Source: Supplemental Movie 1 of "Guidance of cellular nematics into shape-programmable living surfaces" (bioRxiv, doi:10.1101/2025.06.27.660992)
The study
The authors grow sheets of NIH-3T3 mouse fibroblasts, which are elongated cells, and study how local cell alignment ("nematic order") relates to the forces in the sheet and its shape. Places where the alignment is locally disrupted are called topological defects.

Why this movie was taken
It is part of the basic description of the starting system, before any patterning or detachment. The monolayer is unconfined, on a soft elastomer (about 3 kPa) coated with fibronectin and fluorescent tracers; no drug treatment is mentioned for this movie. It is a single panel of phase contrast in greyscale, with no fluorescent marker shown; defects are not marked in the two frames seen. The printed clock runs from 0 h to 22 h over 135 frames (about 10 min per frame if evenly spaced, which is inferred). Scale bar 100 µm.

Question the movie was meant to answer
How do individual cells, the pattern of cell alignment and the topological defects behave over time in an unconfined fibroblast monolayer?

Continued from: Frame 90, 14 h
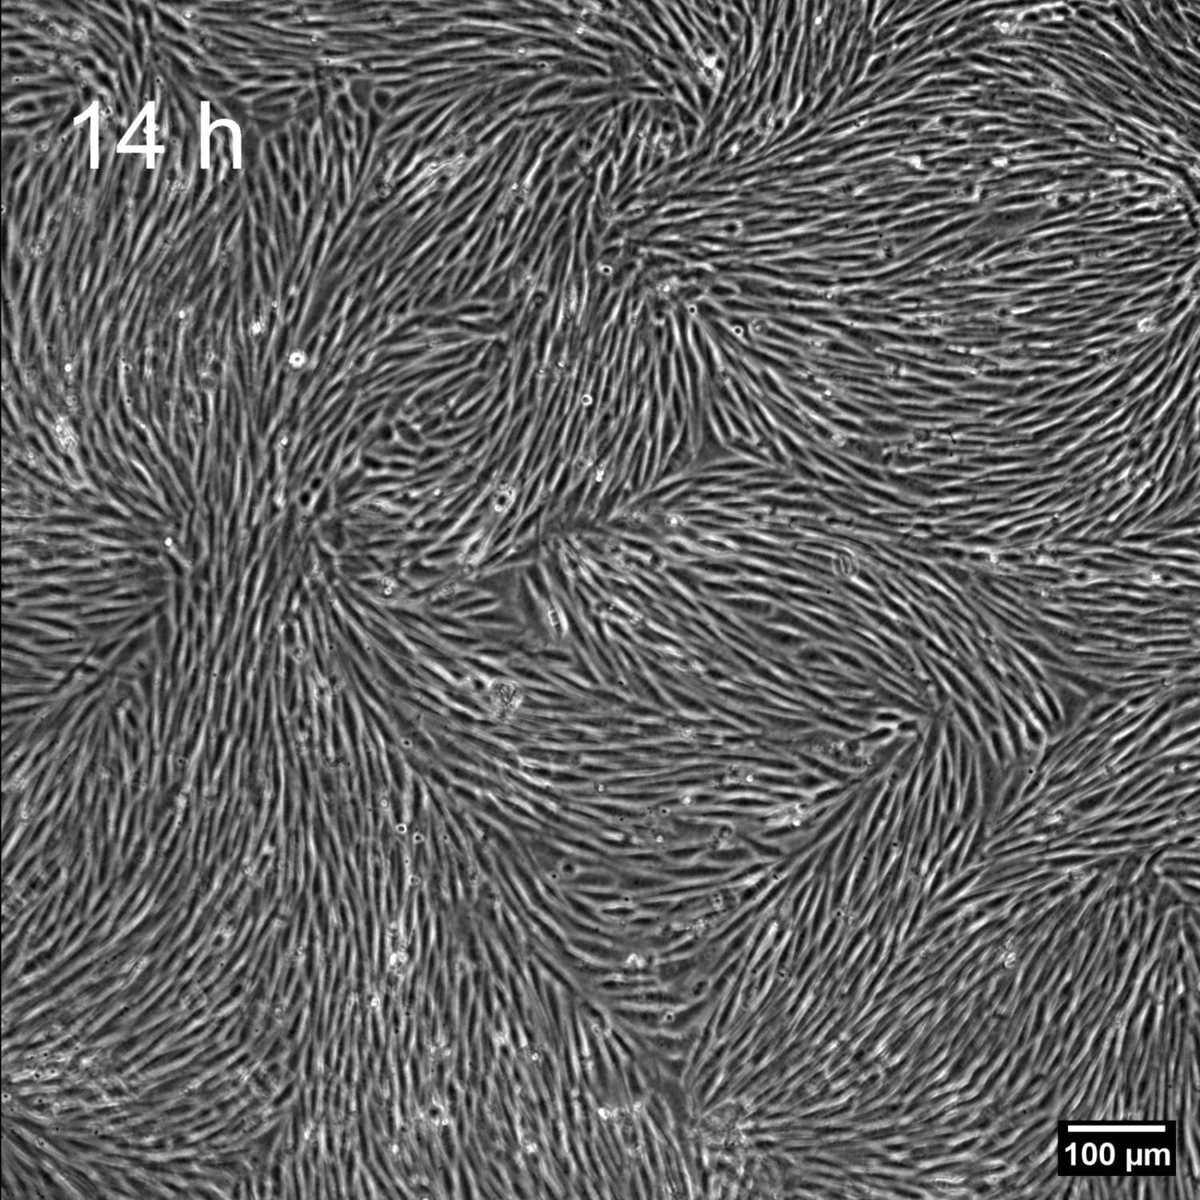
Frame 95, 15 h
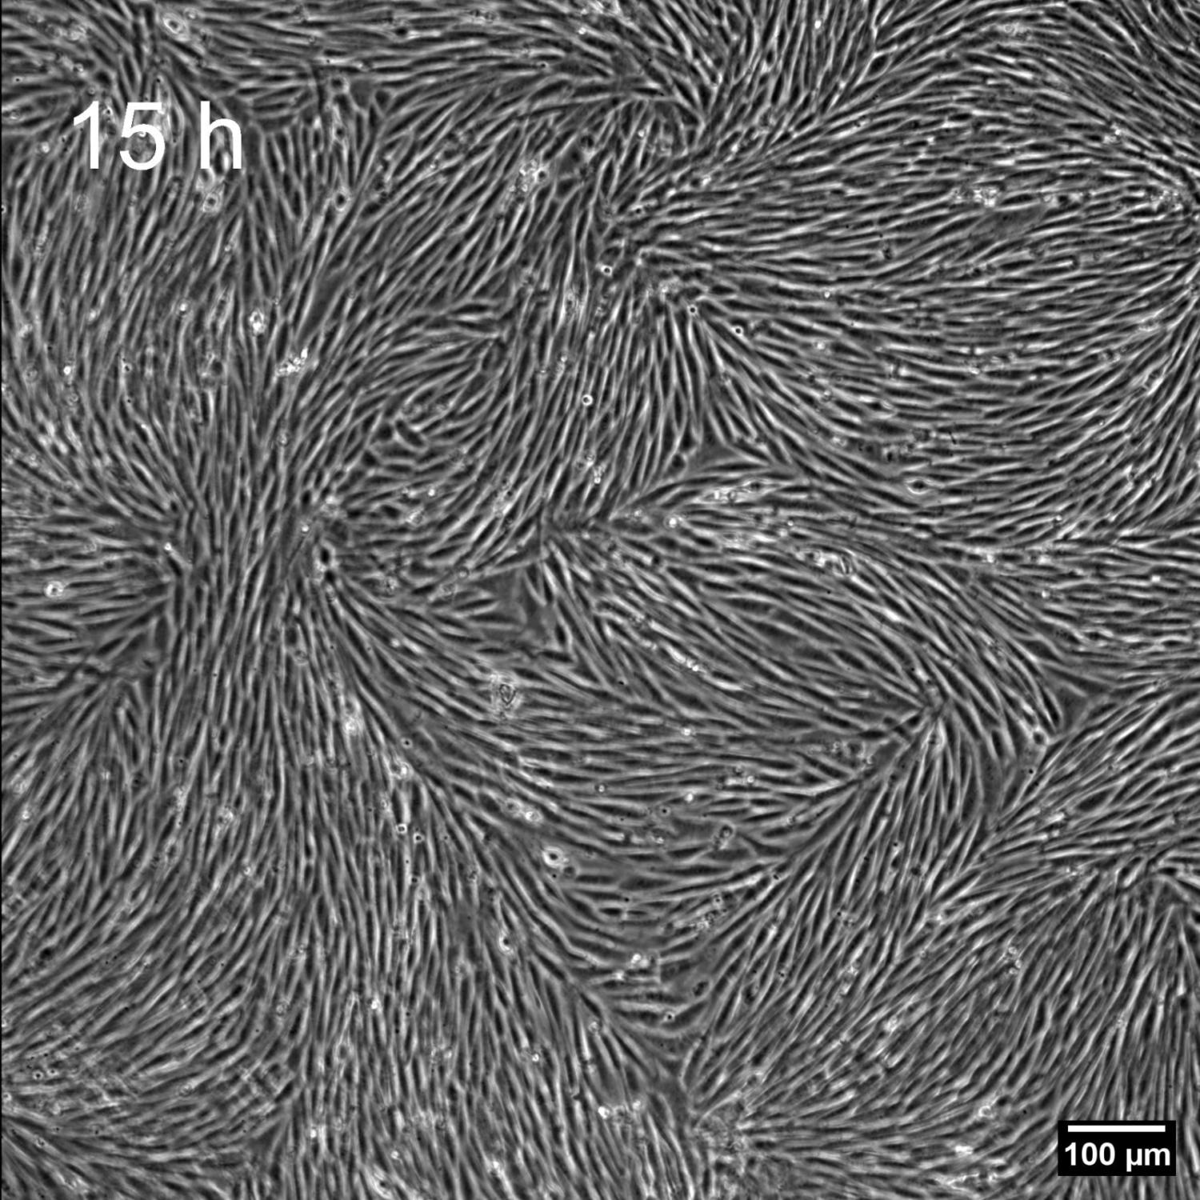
The sheet completes another round of probable divisions with its defects still in place. On the left flank of the smaller pocket above and right of the centre, a cell rounds up, blebs and flattens within about 30–40 min, leaving compact, dark cell bodies beside the still-open gap. The short, bright cell beside the central pocket gives way almost at once to paired dark bodies along the local axis, so it was probably finishing division. The rounded cell above the seam also respreads, and cells at the right fan's tip brighten, then leave compact, dark bodies that may be daughters.

The rounded cell in the column, unchanged for about seven and a half hours, abruptly condenses and splits into two small, very bright bodies, then becomes an irregular cluster by 15 h. Apoptotic fragmentation fits best, perhaps after prolonged mitotic arrest; a delayed division is possible but no spreading daughters appear.

Several cells round along the right fan's lower flank by 15 h, yet both fans still abut the column. Local remodelling therefore continues without visible defect migration.

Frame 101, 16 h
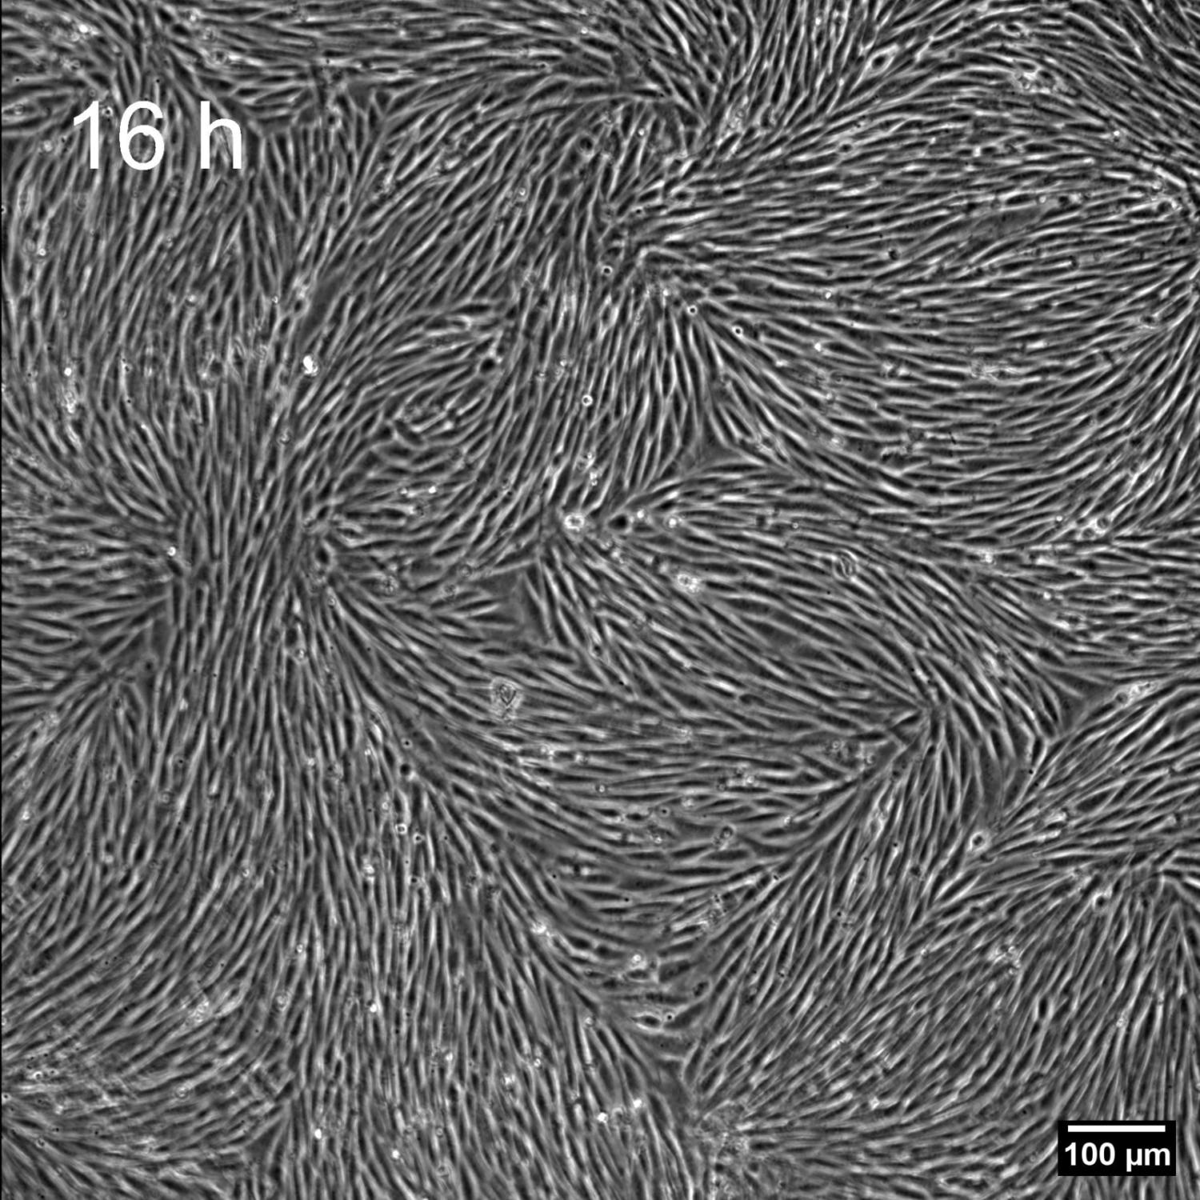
The sheet carries another wave of divisions without moving its defects. Rounded cells in the left fan and along the right fan's lower flank have respread by 16 h. In the domain below the central pocket, a rounded cell becomes two-lobed and flattens within about 20–30 min, consistent with cytokinesis. Farther down, where cells curve between domains, a bright cluster comes and goes about as fast. Late in the hour, cells round on the seam above the central junction. One forms a bright pair and then darkens as it flattens, while its neighbour and another cell in the domain below remain rounded at 16 h.

The irregular cluster in the column shrinks to a small, bright body with no recognisable spreading daughters, which now favours apoptotic fragmentation over delayed division.

The pockets stay open, and both fans still abut the column. At the arch, the comet-like tip of the nested domain also holds its place, so neighbours probably absorb daughters locally, with crowding and adhesion limiting collective flow.

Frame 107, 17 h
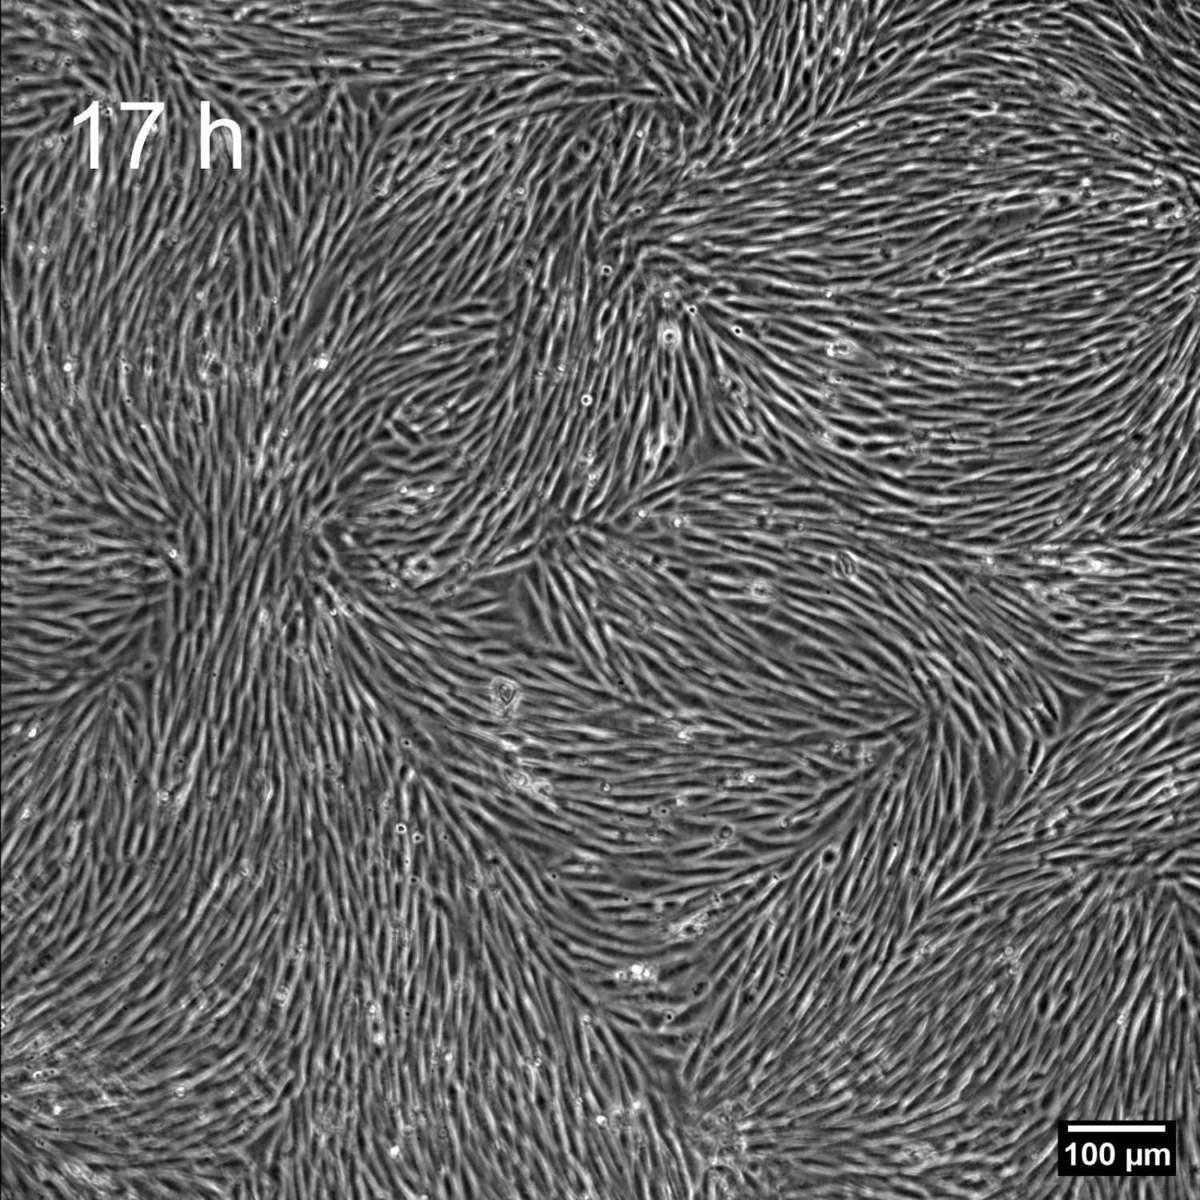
The sheet resolves the seam divisions and starts another round beside the smaller pocket above and to the right of the centre, with its defects still pinned. The rounded cell on the seam loses its bright margin within minutes, and thin cells cover its place, consistent with cytokinesis and respreading. The one in the domain below lengthens along its neighbours and disappears about as fast.

In the second half of the hour, a spindle cell on the pocket's left flank shortens and brightens, then by 17 h forms an elongated, apparently two-part body lying along the local axis. A second cell just above it in the same file rounds up, probably entering mitosis. The packed neighbours may orient such divisions, so daughters lengthen the file rather than disturb it.

The small bright body in the column shrinks further without respreading, supporting apoptotic debris. Both fans still abut the column and both pockets stay open, so division continues without visible coarsening of the alignment pattern.

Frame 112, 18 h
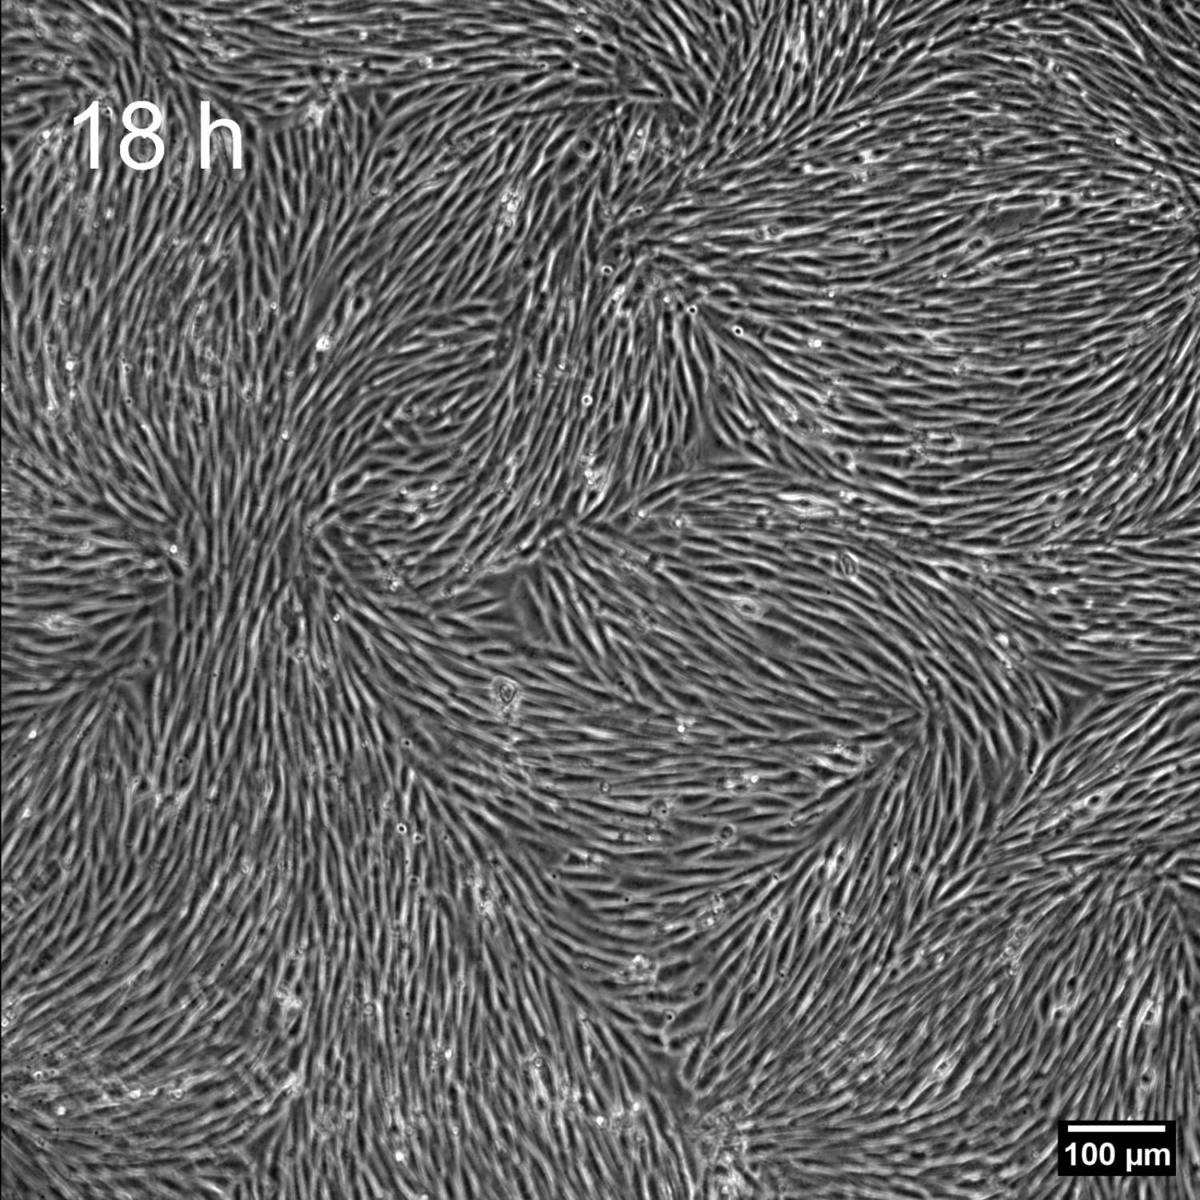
The sheet finishes the divisions beside the smaller pocket and starts others around it, while its alignment stays fixed. The rounded cell on the pocket's left flank lengthens along its file and merges into spindle neighbours within about 20 min. The two-part body below it fades about as fast, so both were probably completing mitosis. To the right, a bright cell splits into a two-lobed pair and disappears just as quickly. On the pocket's right flank, another rounds up, blebs and is mostly flattened by 18 h, again consistent with cytokinesis and respreading.

Two more cells brighten briefly: one on the seam above the central junction, the other at the narrow junction beneath the lens-shaped domain. Both then flatten without visibly reorienting neighbours. Beneath the smaller pocket, a bright spindle-shaped cell at 18 h lies along its domain; contraction or division could explain it.

Both pockets stay open and both fans still abut the column, so crowding and substrate adhesion probably continue to confine these rearrangements locally.

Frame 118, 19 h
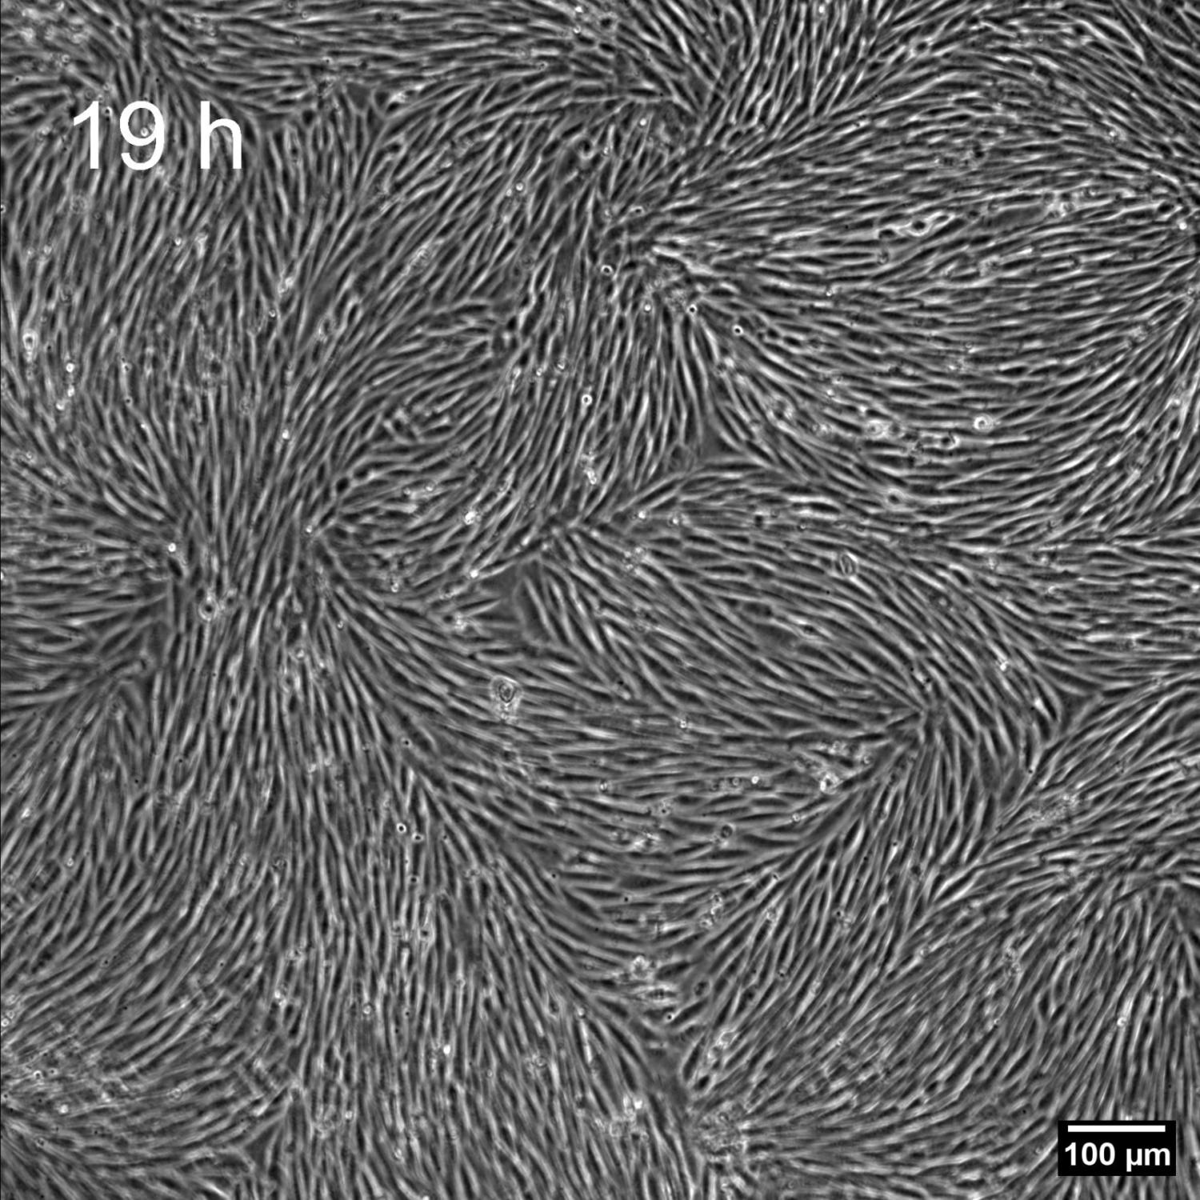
The sheet sends several more cells through probable division around the smaller pocket above and right of the centre, again without moving its defects. Beneath that pocket, the bright spindle-shaped cell grows into a larger, irregular bright body, then flattens along the local axis within about 30–40 min, which now favours division over simple contraction. Above and to the right of the pocket, a cell brightens, becomes a two-lobed pair and fades within about 20–30 min. Others round up in the same domain late in the hour, and several remain bright at 19 h, probably at different mitotic stages.

Close to the comet-like tip below the arch, a bright, blebbed cluster appears and mostly flattens within the hour, leaving a small bright cell while the tip stays put. At 19 h a cell has rounded in the column beside the left fan's tip, perhaps entering mitosis. Both fans still abut the column and both pockets stay open, so even division close to defect cores remains a local disturbance.

